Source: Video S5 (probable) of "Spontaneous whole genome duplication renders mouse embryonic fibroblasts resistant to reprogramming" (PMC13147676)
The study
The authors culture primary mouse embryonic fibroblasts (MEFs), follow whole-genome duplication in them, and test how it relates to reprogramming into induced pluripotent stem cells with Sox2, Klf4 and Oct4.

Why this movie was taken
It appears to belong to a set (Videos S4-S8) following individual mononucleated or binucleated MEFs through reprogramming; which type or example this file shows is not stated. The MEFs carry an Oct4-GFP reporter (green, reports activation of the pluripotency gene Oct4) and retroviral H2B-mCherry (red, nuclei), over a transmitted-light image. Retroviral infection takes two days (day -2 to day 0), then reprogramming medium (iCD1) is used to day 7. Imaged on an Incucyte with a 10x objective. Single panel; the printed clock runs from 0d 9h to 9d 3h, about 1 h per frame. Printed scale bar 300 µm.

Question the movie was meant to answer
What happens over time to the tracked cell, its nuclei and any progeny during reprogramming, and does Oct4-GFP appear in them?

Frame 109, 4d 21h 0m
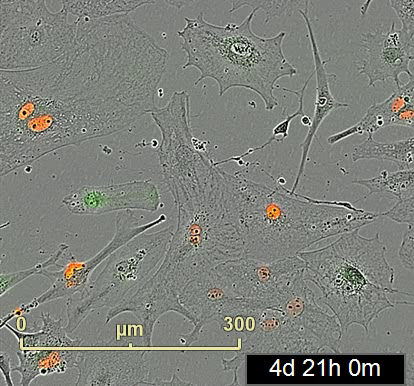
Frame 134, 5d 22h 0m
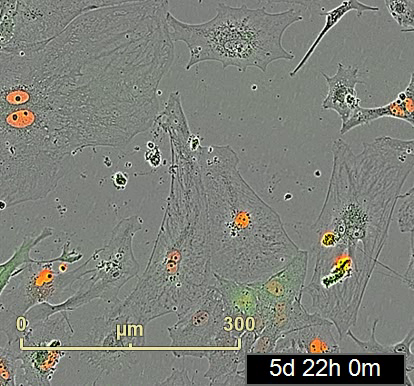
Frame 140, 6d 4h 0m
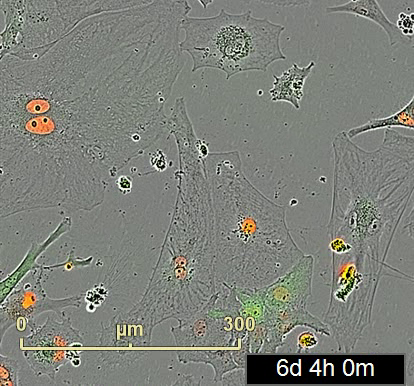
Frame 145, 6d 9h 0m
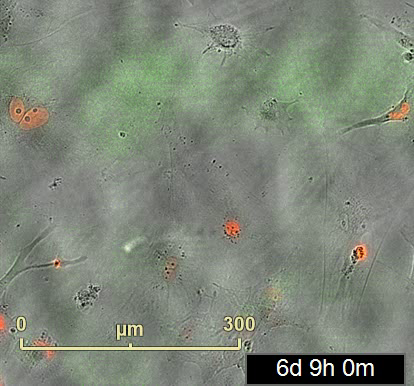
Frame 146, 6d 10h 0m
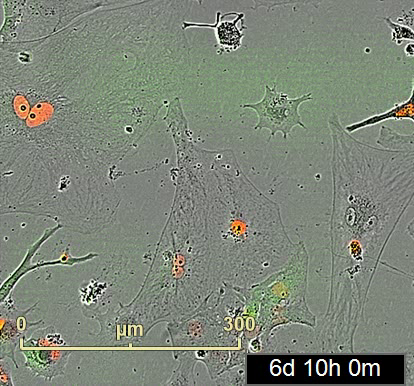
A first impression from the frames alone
Oct4-GFP is strongest in the sisters that stop dividing and weak or absent in the branch that divides most. Seen: the left-hand pair born at about 4d 9h can be followed as two single nuclei through 5d 3h, 5d 9h and 5d 15h to the end, with no visible division in about 114 h. These become the flat upper and left-hand Oct4-GFP cells. Their cousins both divide at 5d 3h. The products of the normal two-way division, low in the group, stay mostly H2B-mCherry only. The family had been dividing at intervals of about 26 h and then 18 h, yet shows no clear mitosis after 5d 14h while GFP rises. This goes against my summary, which said the movie fits a need for proliferation. Known: productive reprogramming is usually tied to fast cycling. Inference: in this polyploid-derived family, reporter activation may accompany cell-cycle exit, either because stable GFP builds up undiluted in arrested cells or because partial reprogramming and arrest share a cause. It is one family, so chance is possible.

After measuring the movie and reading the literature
Arrested cells light up, but not as claimed
In one family of cells being reprogrammed, four of five traced cells that had stopped dividing glowed green for a pluripotency gene, but the first to glow had just divided and later faded, so dividing less does not simply predict glowing more.

The tests that would decide the claim cannot be run here: there is no cell-cycle marker, no raw fluorescence, only one family, and a corner hidden by the clock. The tests that could be run partly go against it.

A dim two-nucleus fibroblast divides at 3d 7h, and its daughters divide at about 4d 9h. One gives the left-hand cell (A) and the upper cell (B); neither visibly divides in the next 114 h and both become green. The other gives cousins that divide at 5d 3h, one with three chromatin masses. That much of the first report is right.

The contrast drawn from it is not. The first cell to turn green is C1, a product of the three-mass division, about 7 h after birth. It leads the tracked nuclei until about f155 (raw green at f143: C1 79, B 46, C3 21, A 6). B and C3 start at f125 and A only at f155. Of five members traceable after their last seen division, four become green and one, D1a, stays dark though it too shows no later division. So dividing less does not predict glowing more. Another D-side cell probably divides at 6d 2h, and very bright cells of unreadable ancestry appear beside D-derived nuclei; if they are D's descendants the claim fails outright.

Undiluted stable GFP does not explain it either. C1 fades from 79 to 28 without visibly dividing or dying, and B and C3 also fall; A stays flat in raw green, so fading is not universal. I favour patchy, partial activation in a clone that largely stops dividing. The link between arrest and reporter is untested, and 'partial' is inferred from flat shape and lack of a colony.

Other movies are mixed. Non-dividing green flat cells recur in 2 of 5: the control, where dim neighbours multiply and turn green later, and Additional file 10. Yet a control cell divides while green, and Additional file 14 has an expanding bright colony, so arrest is not needed. BN2, the binucleated cell probably tracked by the authors, stays dark, so arrest is not enough.

The paper scores GFP+ colonies and describes quiescent progeny of binucleated cells. In the passages read, Fig. 2 and the supplement text I found no account of this bystander family; Fig. 4 was not seen. Searches gave no direct match, but no outside paper was opened. Low interest: one family, with the main contrast weakened.

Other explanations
1. Cell-cycle exit itself favours activation (first reader). About 10%. For: A and B stop early and become bright. Against: C1 lights 7 h after its extra division, before A and B; D1a and the static binucleated BN2 stop and stay dark; a control cell divides while green; a green colony expands. Arrest is neither necessary nor sufficient. The needed test, GFP against division history over many families, cannot be run on these files.
2. Stable GFP accumulates undiluted. About 15% as main cause. For: A, B and C3 rise over 30-50 h. Against: one extra division dilutes only twofold while D1a is near zero; C1, B and C3 lose raw signal without division.
3. Inherited branch differences (factor dose, or aneuploidy after C's three-way division). About 12%. For: C1 and C3 light, the D1a line does not. Against: A and B, from an ordinary division, also light. Not measured.
4. Display or autofluorescence artefact. Under 5% for the main signal: green follows cell outlines, and mCherry-only neighbours stay near baseline apart from debris over BN2.

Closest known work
PMC13147676 (source; the only paper opened): same cells and reporter, quiescent progeny of binucleated cells described. Left over: Oct4-GFP in 4 of 5 traced non-dividing members of one family from a two-nucleus cell.
Seen as search abstracts only, not opened: PMC3617278 (omitting c-Myc greatly enhanced iPS generation; title links proliferation rate to efficiency; not reporter brightness within a clone); PMC4971472 (p18 blocks reprogramming; points the other way); PMC12407333 (shortened G1 favours reprogramming; points the other way); PMC5983785 (cell-cycle exit in cardiomyocyte reprogramming; different fate); PMC5413903 (barcoded lineages; kinship and success).
Seven searches gave no sister-by-sister match, but no outside paper was read, so absence in print is not established.

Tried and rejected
The first automatic C1 track jumped to a neighbour and the scale text; replaced with text masked. BN2's rise at about f180-187 rejected as debris. My earlier statement that all tracked cells fade is withdrawn for A, whose raw green is flat. Regional green sums are used only for rough comparison, as cells overlap and text hides parts. Tracing the lower-edge bright cells to D failed. Ploidy from retroviral H2B-mCherry was not attempted. Whether the control colony's dim founders are kin of its bright pair was not resolved.

